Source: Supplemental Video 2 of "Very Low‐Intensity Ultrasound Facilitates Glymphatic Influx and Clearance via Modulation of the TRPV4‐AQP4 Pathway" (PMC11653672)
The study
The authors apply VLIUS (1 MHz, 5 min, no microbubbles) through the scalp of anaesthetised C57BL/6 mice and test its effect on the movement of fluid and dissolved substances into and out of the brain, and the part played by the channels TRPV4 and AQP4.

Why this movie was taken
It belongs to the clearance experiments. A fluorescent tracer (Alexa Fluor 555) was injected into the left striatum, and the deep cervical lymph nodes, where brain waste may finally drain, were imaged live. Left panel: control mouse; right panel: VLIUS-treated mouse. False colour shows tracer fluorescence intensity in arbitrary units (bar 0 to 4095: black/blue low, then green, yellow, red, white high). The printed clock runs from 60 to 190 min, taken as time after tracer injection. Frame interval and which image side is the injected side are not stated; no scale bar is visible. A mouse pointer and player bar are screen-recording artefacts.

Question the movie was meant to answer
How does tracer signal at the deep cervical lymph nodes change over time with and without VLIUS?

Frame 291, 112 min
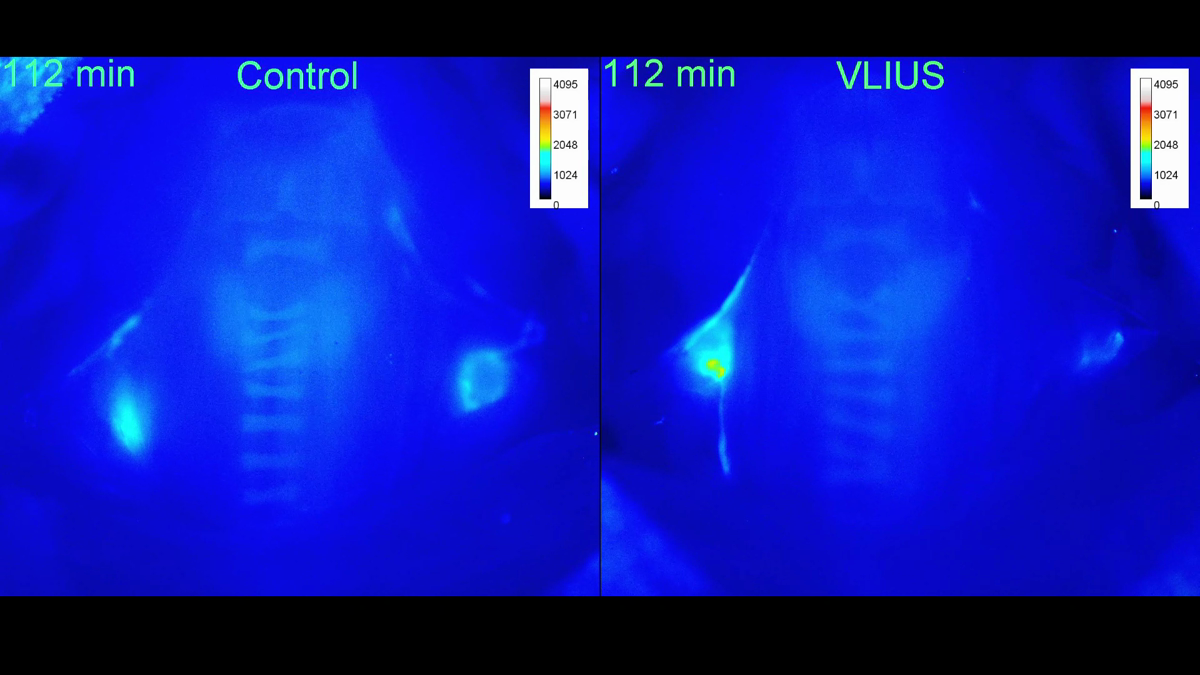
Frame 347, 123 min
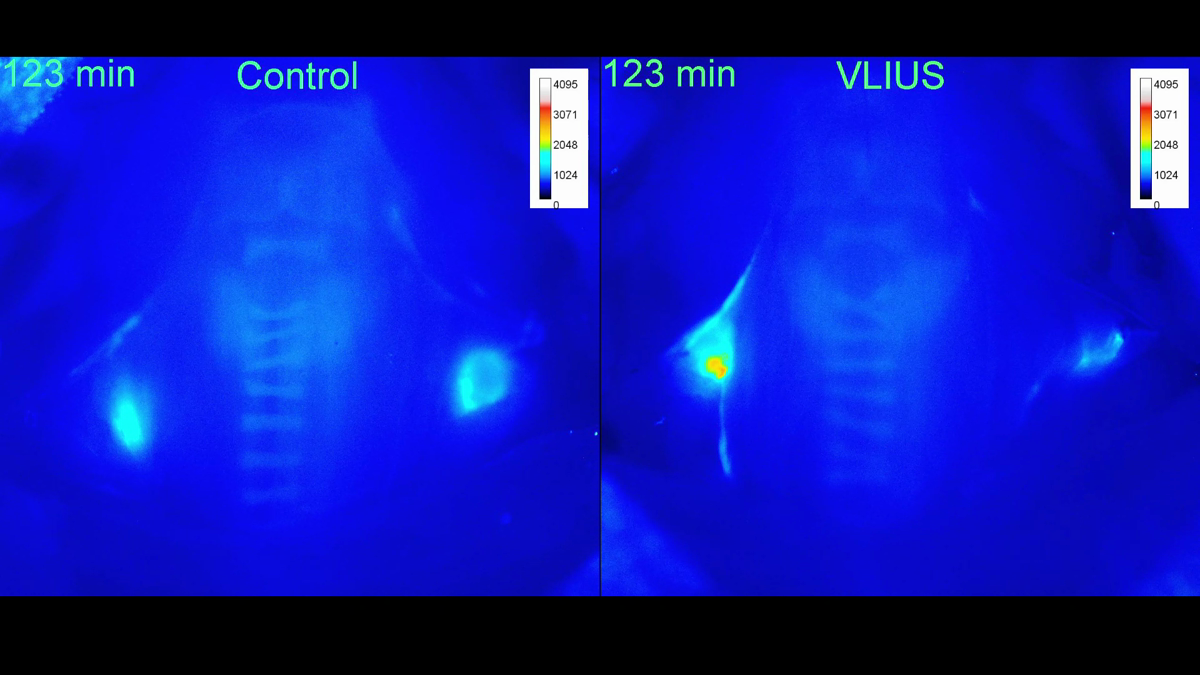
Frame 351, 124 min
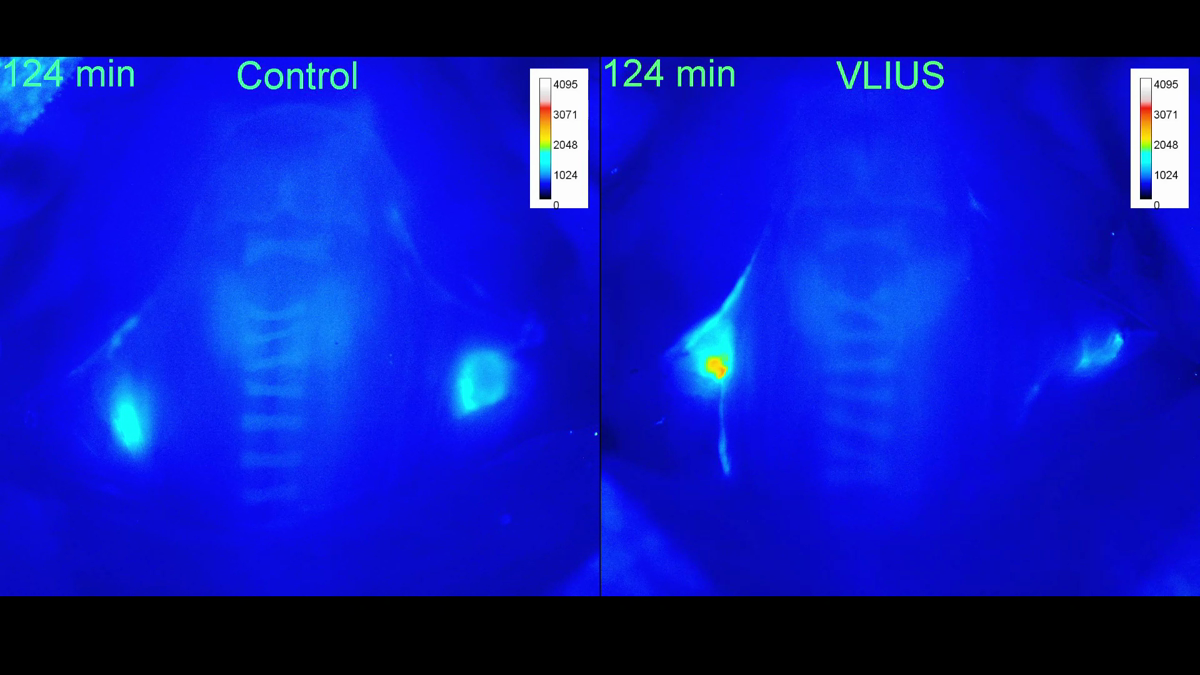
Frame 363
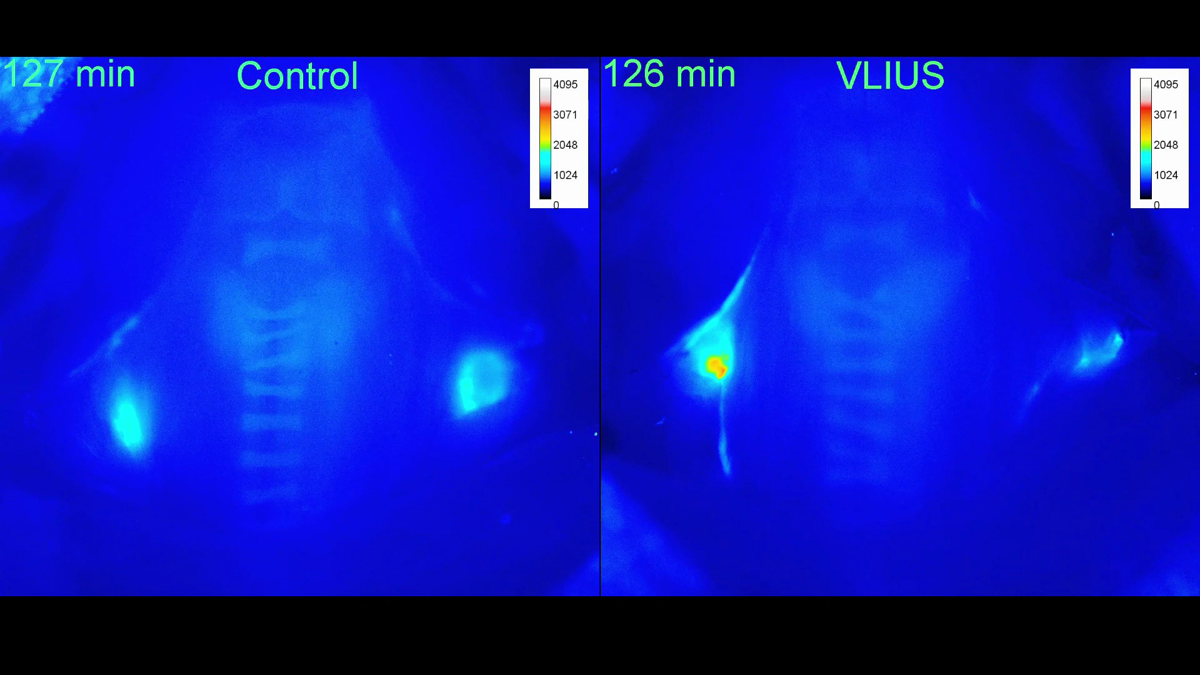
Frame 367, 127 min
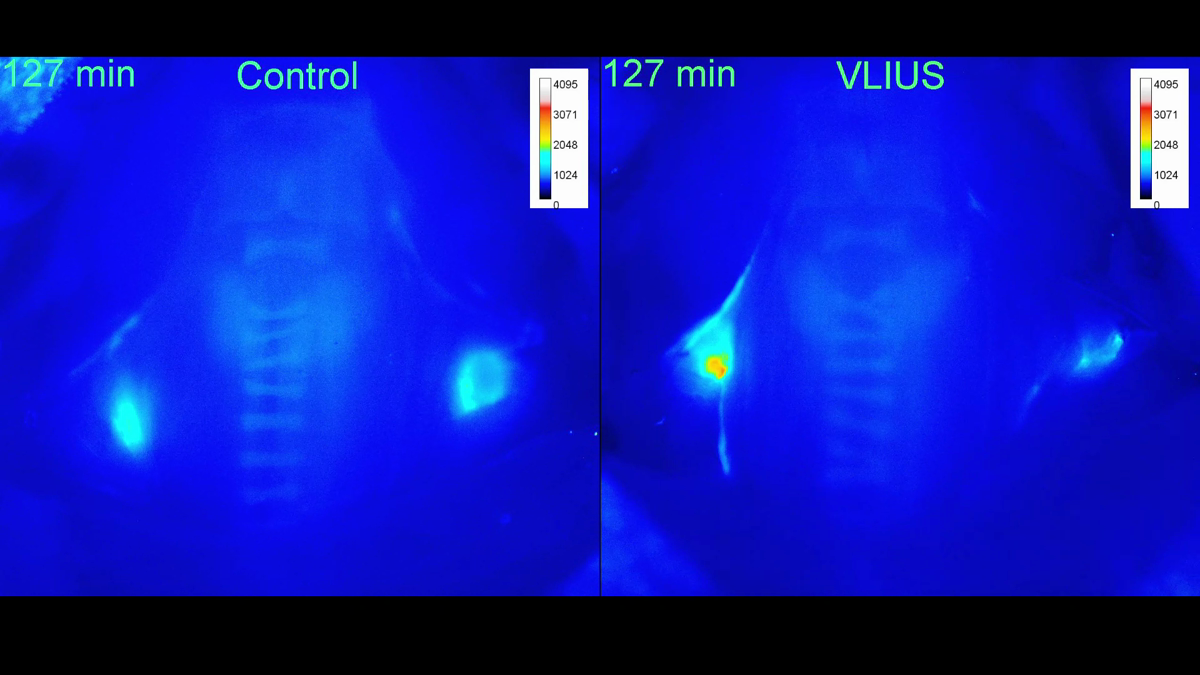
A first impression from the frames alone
A collector sits as a head-side dot for about half an hour, lengthens slowly past a node, then fades head side first. Seen: a small head-side mark is present from about 105 min, becomes a strand only from about 134-138 min, reaches a bend beside the hooked node by about 153 min, and then runs medially and caudally, parallel to that node's outflow with no visible junction. From about 183 min it loses about half its contrast while the hooked node keeps its signal. Established: lymph should cross such a short neck segment far sooner than this. Inference: the lengthening may be tracer rising to a visible level, or segments opening or losing valve closure in turn. If it is unconnected, it would let some brain-derived solute bypass this node's filtration. The early fading suggests a transient supply unlike that of the main afferent.

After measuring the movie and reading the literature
One presumed neck lymph vessel fills in steps
In one ultrasound-treated mouse, a thin presumed lymph vessel in the neck filled with brain tracer in stages: a hold of about 40 minutes at its head end, a sudden advance, about 23 minutes of slow brightening, then a rush of two to three minutes past a node, and some 25 minutes later it dimmed along most of its length within about three minutes.

First, the limits. Stepwise filling was found in 1 of 5 strands measured, in 1 of 2 mice. Nothing here stains lymphatics, shows valves, measures flow or resolves depth, so cause and node bypass are untested.

The strand is real. It runs 261 px from beside the larynx to a sharp bend near the hooked node, then medially and caudally beside that node's outflow. What the first reader called slow lengthening is less even than that. A head-side mark rises from about 88-92 min, but little appears below it until about 133 min. The next 40 px then switch on in about two minutes. The middle reach is faint at almost the same time but takes until about 158 min to fill, held at the bend. The bend and the 100 px beyond then fill by about 161 min. Against quiet-window changes, the 134 min step is large upstream (+53, +24 AU) and absent beyond the bend (+1, +2); the 159 min step is +62 and +37 there.

The late loss is also real but was misdescribed: nearly simultaneous at about 185-187 min, deepest in the upper-middle reach, least at the extreme head mark. Raw intensity falls while other fine features stay sharp. A dark line and background rise appear just before it, so local tissue change is possible. Playback freezes soon after.

Biology: deep cervical collectors have valves every 250-750 um, and a cited mouse afferent velocity is about 6 mm/min. On the paper's bar this path is about 2.6 mm, under a minute at that speed. Tens of minutes of holding therefore point to stalled or very intermittent delivery. I favour hold-and-release at a valve, kink or contracted segment (0.5).

Evidence against a purely local gate: the head mark's own largest rise is near 132 min; at 159 min the filled reaches rise too and the hooked node gains faster (7.5 to 12.2 AU/min); at 184-188 min node gain slows to 2.1. Background steps explain part of this, but pulsed supply remains a serious rival (0.25).

The control's right head-side spot appears near 96 min and falls to half by about 140 min while its node fills, so fading upstream is not special to ultrasound; and fading afferents after a bolus are published. The paper shows the strand unlabelled in Fig 2G and does not discuss it in the passages found. This is a modest new case, worth faster imaging in a lymphatic reporter with 3D tracing.

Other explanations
1. Pulsed tracer supply, with the strand crossing visibility as concentration rises (0.25; raised after). For: head-mark rise near 132-134 min, shared rise of filled reaches and faster node gain at 158-163 min, slower node gain at 184-188 min. Against: the head mark was bright for 40 min before; its 134 min rise is inside quiet limits; supply alone should reach both sides of the bend almost together, yet they differ by up to 25 min.
2. Local mechanics or optics, such as tissue shift, drying, retractor pressure or depth (0.18; most plausible for the fade). For: a dark diagonal line and background rise appear from about frame 635, and loss is nearly simultaneous. Against: other fine features hold contrast, drift is small, and it does not explain ordered filling.
3. Display, splice or compression artefact (0.04). For: background steps near frames 525 and 635, duplicates. Against: steps are several times larger than background changes relative to local contrast and confined to particular reaches.
4. Slow continuous creep (0.03). Against: the steps.
Node bypass is a separate, untested claim: a flat widefield view cannot tell it from a hidden junction or entry into a more caudal node.

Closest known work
NEAREST: PMC13596731 (passages read): rat dcLN MRI; afferent streams are intermittently interrupted, attributed to valves, and afferent signal dissipates as tracer clears; it cites an oscillating afferent velocity of about 6 mm/min in mice. Same: interrupted afferents and later fading. Different: 5-min frames, no ordered stepwise filling.
PMC10808075 (passages read): tracer imaging of medial and lateral deep cervical lymphatics, valves 250-750 um apart, drug-altered outflow under anaesthesia. Same vessel class is likely; no minutes-long stepwise filling in the passages found.
PMC5681558 (passages read): tracer in deep cervical nodes 10 min after CSF infusion; mandibular collectors contract about 14 per min under anaesthesia. Same drainage, far faster.
PMC4785392 (passages read): valve opening and lymphangion contraction in mouse flank collectors under anaesthesia.
PMC6961945 and PMC12148206: search openings only, not opened.
LEFT AS NEW: the timed, ordered hold-and-release along one neck strand with later near-simultaneous dimming, in 1 mouse.

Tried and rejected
Whole-field defocus as the fade: other fine features stay sharp. Haze alone: raw centre falls. Playback freeze as the fade: most loss precedes it. Drift off the path: 1-2 px against a 5-px band. Uniform slow front: contradicted by the kymograph. General property of neck strands: 4 of 4 other strands do not show distance-ordered steps. A sharpness score as proof of stepping: dropped, because it overlaps with the faint control strand. Control left-strand traces and the control right strand at s 60 (amplitude 0) are unusable; contrast near nodes is confounded by halo, so the VLIUS right outflow's apparent end/peak 0.52-1.02 is not interpreted. Searches for node bypass and intermittent cervical filling gave no matching title or opening; 9 of 10 searches used, on titles and abstracts only.

